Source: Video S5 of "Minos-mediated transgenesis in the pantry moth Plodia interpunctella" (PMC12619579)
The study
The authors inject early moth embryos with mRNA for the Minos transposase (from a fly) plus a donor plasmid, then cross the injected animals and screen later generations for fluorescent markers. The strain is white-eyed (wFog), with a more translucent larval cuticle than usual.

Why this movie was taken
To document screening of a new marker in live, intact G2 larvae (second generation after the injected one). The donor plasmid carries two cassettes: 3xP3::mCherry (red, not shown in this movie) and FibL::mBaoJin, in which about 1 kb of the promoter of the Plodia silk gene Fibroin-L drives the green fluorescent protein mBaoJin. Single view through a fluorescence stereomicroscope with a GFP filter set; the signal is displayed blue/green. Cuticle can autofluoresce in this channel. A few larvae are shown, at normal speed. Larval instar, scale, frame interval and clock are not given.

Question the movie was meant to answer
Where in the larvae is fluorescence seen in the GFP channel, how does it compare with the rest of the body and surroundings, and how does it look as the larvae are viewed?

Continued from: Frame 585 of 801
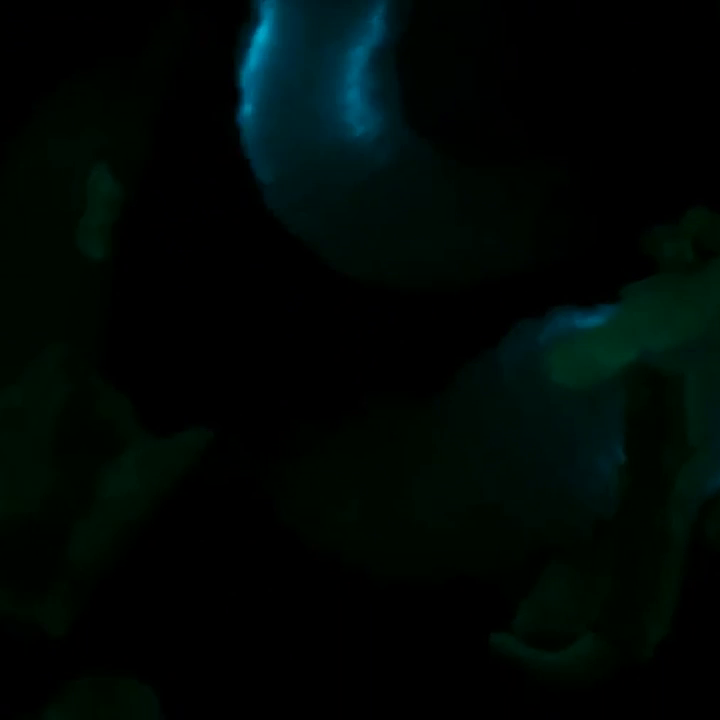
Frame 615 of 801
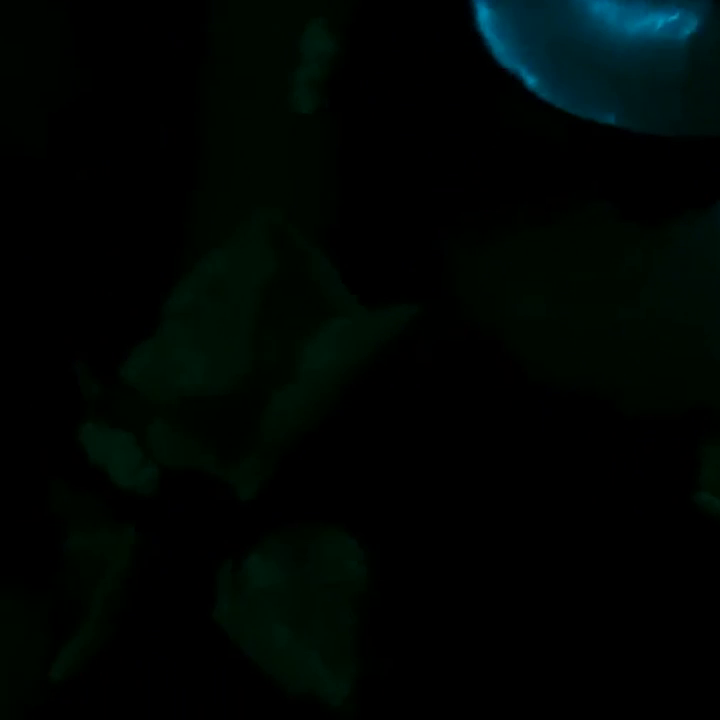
The third larva crawls on around its curve, and its silk glands follow into the bend. Its dim end reaches forward first and leaves view. The leading end of the inner mBaoJin band then advances in bursts by roughly a body width relative to the flakes, several times further than the convex wall has shifted, before levelling off. The inner band turns from lengthwise to following the bend, and the outer gland's glow extends as a beaded line along the convex wall. Bend segments that were nearly dark now carry scattered gland light, so the expressing region's edge is not fixed to a place on the bend.

Advance of the body itself explains part of this; the bursts are probably muscle contraction and haemolymph pushing the slack tubes ahead, as in the other crawling larvae. New expression would be far too slow.

The first larva's dim end stays almost still, then swings toward the third larva late on; its gland glow drops out because the view moves. Beyond it, a faint tube about as wide as a larva, with a flake lying across it, straightens from a curve, and the flake tilts as it does so. This is probably another larva's trunk. No gland shows in the visible part.

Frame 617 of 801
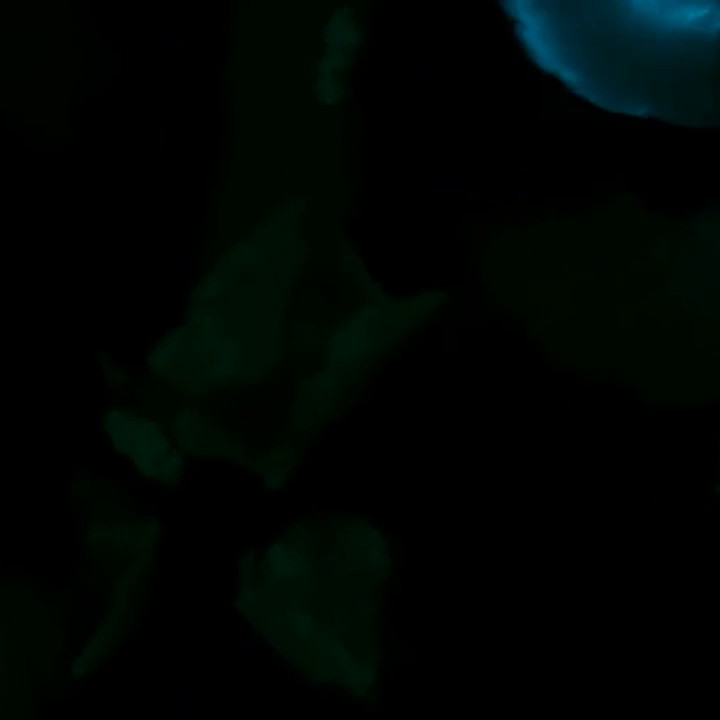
The larvae make no visible movement over these two frames. The dim end of the first larva, the flakes and the faint curved trunk beside them shift by about the same amount, so the view is moving. The body-wall muscles of the third larva still hold the curl, and its inner silk gland is slipping out of view because of that shift. The pause fits the levelling-off just before.

Brightening shows how much mBaoJin light spreads beyond the gland. The third larva's bend still far outshines the flakes, apart from a dimmer patch along the curve, while the first larva's exposed end is dimmer than most flakes and slightly brighter only toward the rest of its body. That supports scattered gland light over cuticle autofluorescence. The faint trunk under the tilted flake is just as dim and shows no gland. It could be the gland-free end of a carrier or a sibling without the transgene, so it cannot be scored yet.

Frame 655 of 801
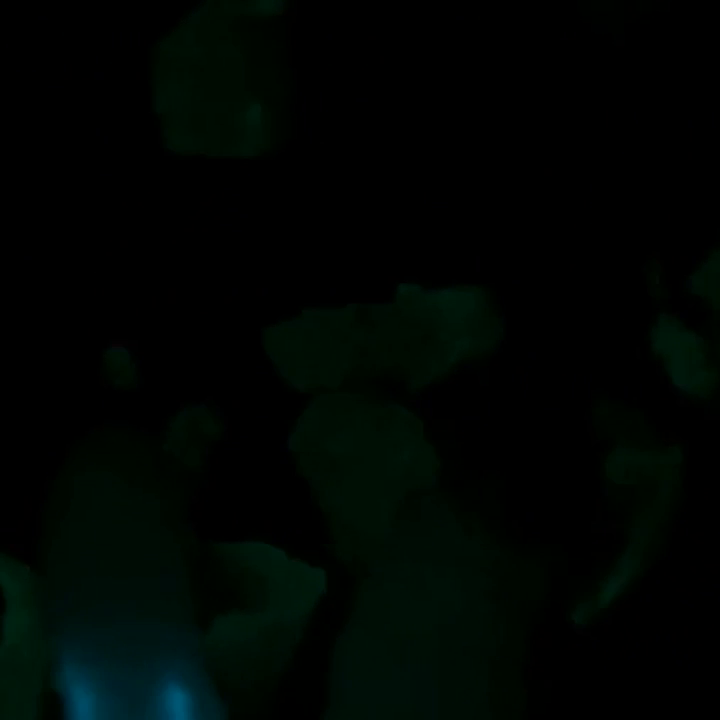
Another larva carries the paired silk-gland pattern. As the view moves, an animal appears with two mBaoJin spots side by side, near opposite flanks and at nearly the same body level, while its rounded end beyond them is dim. This looks like both glands seen from above or below, and it fits expression stopping short of the body end. It holds still relative to a nearby particle; whether it is new or was seen earlier is unclear.

Beside it, another larva's dim, out-of-focus end first stays close to a curved flake, then late on quickly swings away to overlap a rounder flake. Body-wall muscles on one side probably shorten. No gland is visible in this part, but most of the animal is out of view, so it is not evidence of a negative sibling.

Earlier, the first larva's dim end draws slightly away from the flakes before leaving view. The faint trunk under the tilted flake also bends again, its lower part bulging out on one side of the flake, which makes bedding unlikely. The stretch of it that could be followed looks longer than the dark ends of the marked larvae and holds no gland signal. It may be a sibling without the marker, but the rest of it is never seen here.

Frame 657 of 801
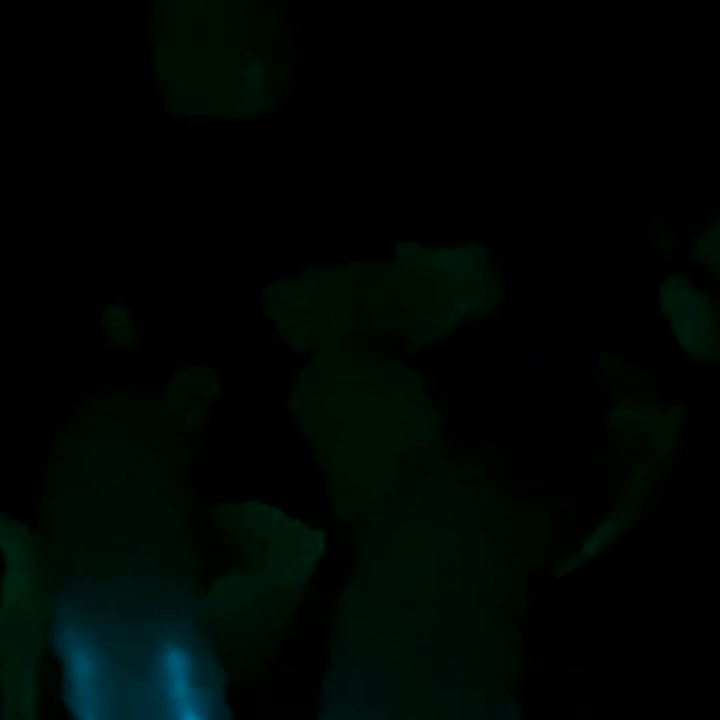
The larva with the paired spots turns out to carry two lengthwise silk glands. As the view moves, each mBaoJin spot continues into a narrow band, and the two run nearly parallel near opposite flanks. The spots were therefore the near ends of the visible gland stretches, or bends where they turn deeper, which strengthens the earlier reading that this animal is seen from above or below. The haze between the bands, weaker than either, is probably scattered gland light, and it fades within a short distance toward the rounded, dim end.

The larva does not measurably crawl, since its body and the particles beside it shift together. The neighbour's end also stays over the rounder flake, so its swing has paused. Its newly exposed trunk carries a very faint glow, tinted like the gland signal and unlike the flakes. This is probably scattered light from a gland still out of sight, hinting that it too carries the marker, though no gland is resolved.

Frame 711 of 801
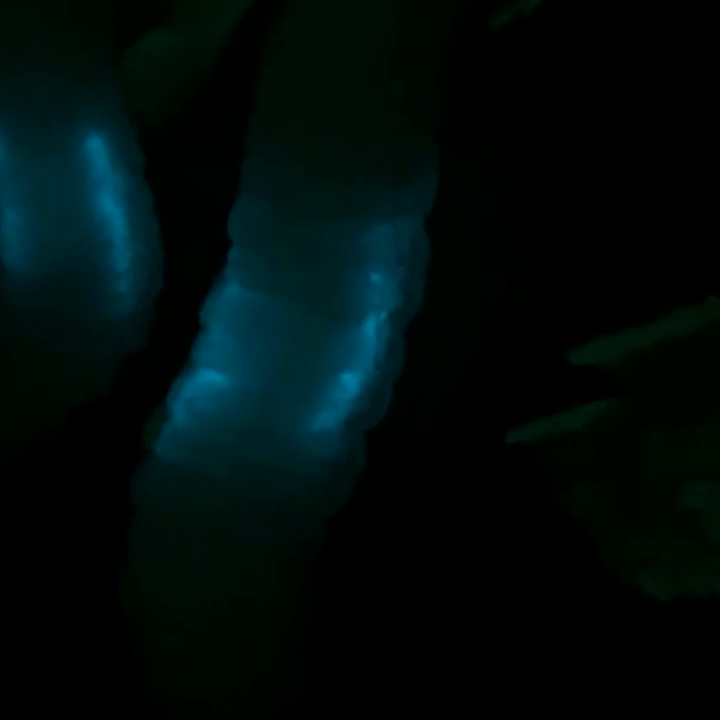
The neighbouring larva proves to carry the marker, and the other larva's silk glands fold and stretch as its trunk buckles. As the view travels along the neighbour, glow rises through its trunk and resolves into two mBaoJin-bearing glands, confirming that the earlier tint was scattered light. One gland runs as a knotted line just inside a dim scalloped body wall; the other curls into a hook, probably a fold in the slack tube. Glow steps at segment creases, and the trunk beyond both ends of the glands falls back to near flake level.

The larva with the paired spots is no longer still. Its fully visible inner band first shortens gradually. Late on, the flank suddenly bulges outward at gland level and the band swings oblique across the trunk. Within a few frames the bulge flattens and the band lies straight again at nearly twice its shortest length, mainly because its far end moves away from its near end relative to the flakes. Probably trunk muscles on one side compress and then release both body wall and gland, although rolling could expose more of it. Through this, expression stays mid-trunk.

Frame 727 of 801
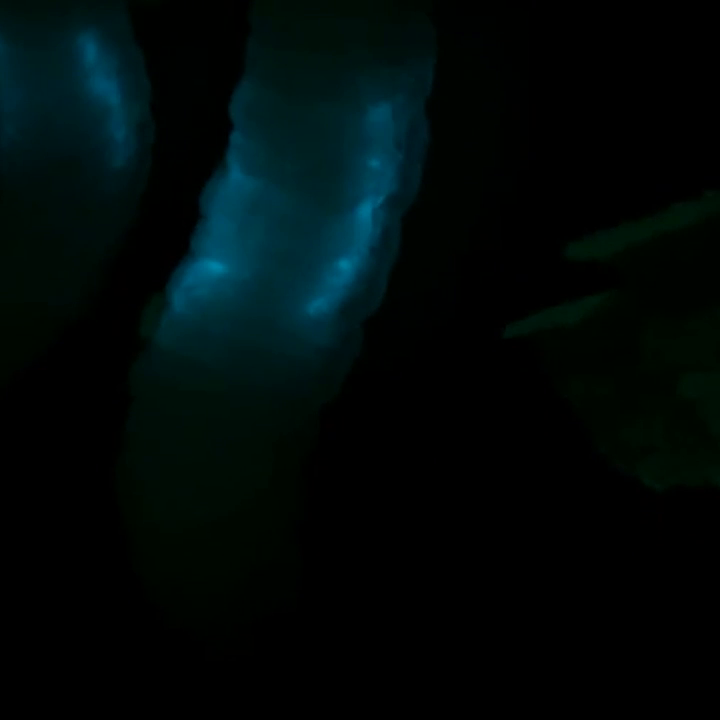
The silk gland of the larva with paired bands shortens again soon after its stretch. Relative to the flakes, the near end of its inner mBaoJin band hardly moves, while the far end draws back quickly early on and then stays back, leaving the band about a quarter shorter. The surrounding glow retreats with it, so the light follows the gland rather than a fixed patch of cuticle. A back-and-forth this fast fits a slack tube being compressed and released by trunk muscle, although body roll could also hide part of the band.

The neighbour stays nearly still, and its hooked gland and knotted gland keep their places against the segment creases. The upper part of the knotted gland gradually becomes clearer, probably because a fold rises or comes into better focus, since expression could not change so quickly. As the view moves, more of its dim trunk tapers out of sight with no gland signal, extending the evidence that mBaoJin is confined to the mid-trunk.

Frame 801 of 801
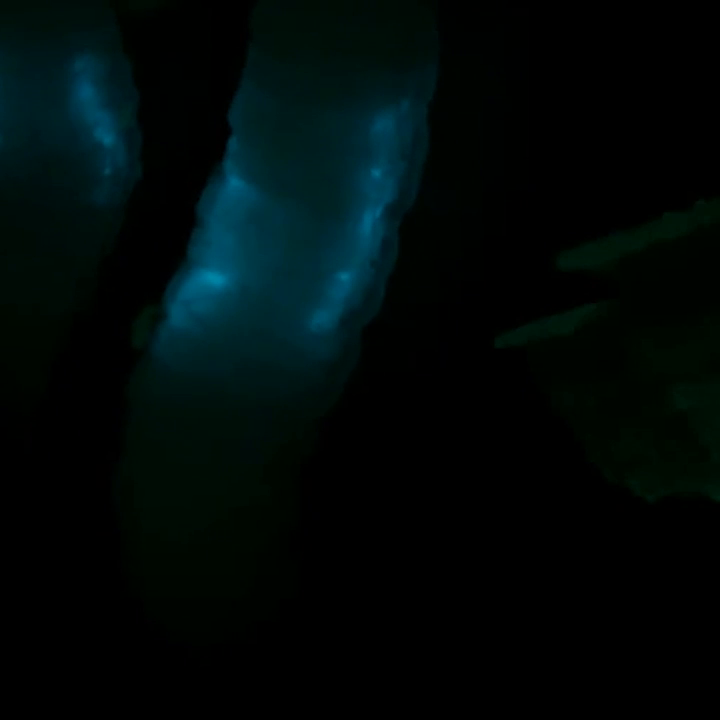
The silk gland of the larva with paired bands shifts toward that animal's dim end. The dim trunk first straightens and reaches further along its axis. Then the near end of the inner mBaoJin band creeps toward the dim end while the far end holds, so the band shortens by about a seventh. In a quick step around frame 761 the smooth band breaks into beads and a faint new tip appears beyond its far end. It then mostly keeps this form, its near end easing back a little, and finishes only slightly longer than it began. Trunk muscles probably stretch the body and push or release the slack tube, although crawling or roll could contribute. The beads are probably folds, or glow interrupted by body-wall creases.

The neighbour stays nearly still, with its hooked gland in place and only slight reshaping at one end of the knotted gland.

Both trunks stay dim beyond the glands, so the movie ends as it began: movable, paired mid-trunk sources, consistent with silk gland expression. It cannot show whether mBaoJin lies in the cells or the lumen.

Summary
Caterpillar silk glands are paired labial glands. In Plodia, Fibroin-L transcripts are specific to the posterior gland, which runs beside the gut in abdominal segments 3 to 5 (PMC12661448). Here about 1 kb of the Fibroin-L promoter drives mBaoJin, already present at frame 1 as two lengthwise bands in the mid-trunk. Siblings show the same pattern (frames 101, 657, 711), while trunk beyond the glands stays nearly dark. The movie has no clock, so times are frame numbers.

The glands move as the larvae do. During crawling (frames 25–29 and about 127–277), the band ends jump, hook, slip back and straighten relative to flakes and body, by up to about half a body width. Front-end swings (277–463) move the second larva's gland little, and no gland moves visibly on its own when the trunk rests (463–485). In a C-shaped larva (535–615), the dark end leads, the inner band bunches, then advances in bursts into the bend. Late on (693–801), another larva's flank buckles and its gland shortens, stretches to nearly twice its shortest length and shortens again. Probably trunk muscles and haemolymph push a slack tube, though body roll may contribute. Expression itself shows no measurable change.

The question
Fluorescence lies in paired, narrow, internal bands in the mid-trunk, matching the known position of the posterior silk glands (frames 1, 101, 657, 711–801). The bands far outshine the rest of the body and the flakes. Haze around them is probably scattered mBaoJin light, fading over a few segments to trunk often dimmer than the flakes (477, 617). One or two bands appear depending on how the larva lies, and they bend, fold or leave view while remaining easy to recognise.

The movie answers location, contrast and appearance clearly. It only partly answers tissue identity: there is no dissection and no confirmed non-transgenic sibling, and cells cannot be separated from lumen. One faint, moving trunk without a visible gland (585–639) might be a non-carrier, but only part of it is seen.

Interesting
1. Gland position is not fixed to a body level (frames 127–277, 585–615, 693–801). Loose suspension could let glands tolerate crawling. I am fairly sure they move, less sure how much is body roll. Filming restrained larvae from two angles, with marks on the cuticle, would separate these.

2. Expression stops well short of the body ends (371, 477, 801). The thick middle gland passes through the front trunk in Plodia, so its darkness suggests posterior-gland restriction, as for native Fibroin-L, rather than a duct too thin to see. In a companion clip of a fifth-instar larva with the same construct, where the head is visible, the glow likewise forms one mid-body block with a long dim stretch behind the head. Confidence is fairly high for the pattern, moderate for the exact boundary. Dissected glands, imaged alongside in situ hybridisation for native Fibroin-L, would test it.

3. The dark front trunk and the absence of a glowing thread, even during repeated front-end swings (277–371), raise the possibility that mBaoJin stays inside gland cells. In silkworms, a full Fibroin-L–GFP fusion does reach the cocoon (cited in PMC11144906), so a promoter-only reporter may behave differently. Alternatively the larvae were not spinning, or deep luminal signal was too faint. Confidence is low. Collecting silk from spinning larvae for fluorescence imaging and immunoblotting, and sectioning glands, would show whether mBaoJin is secreted.

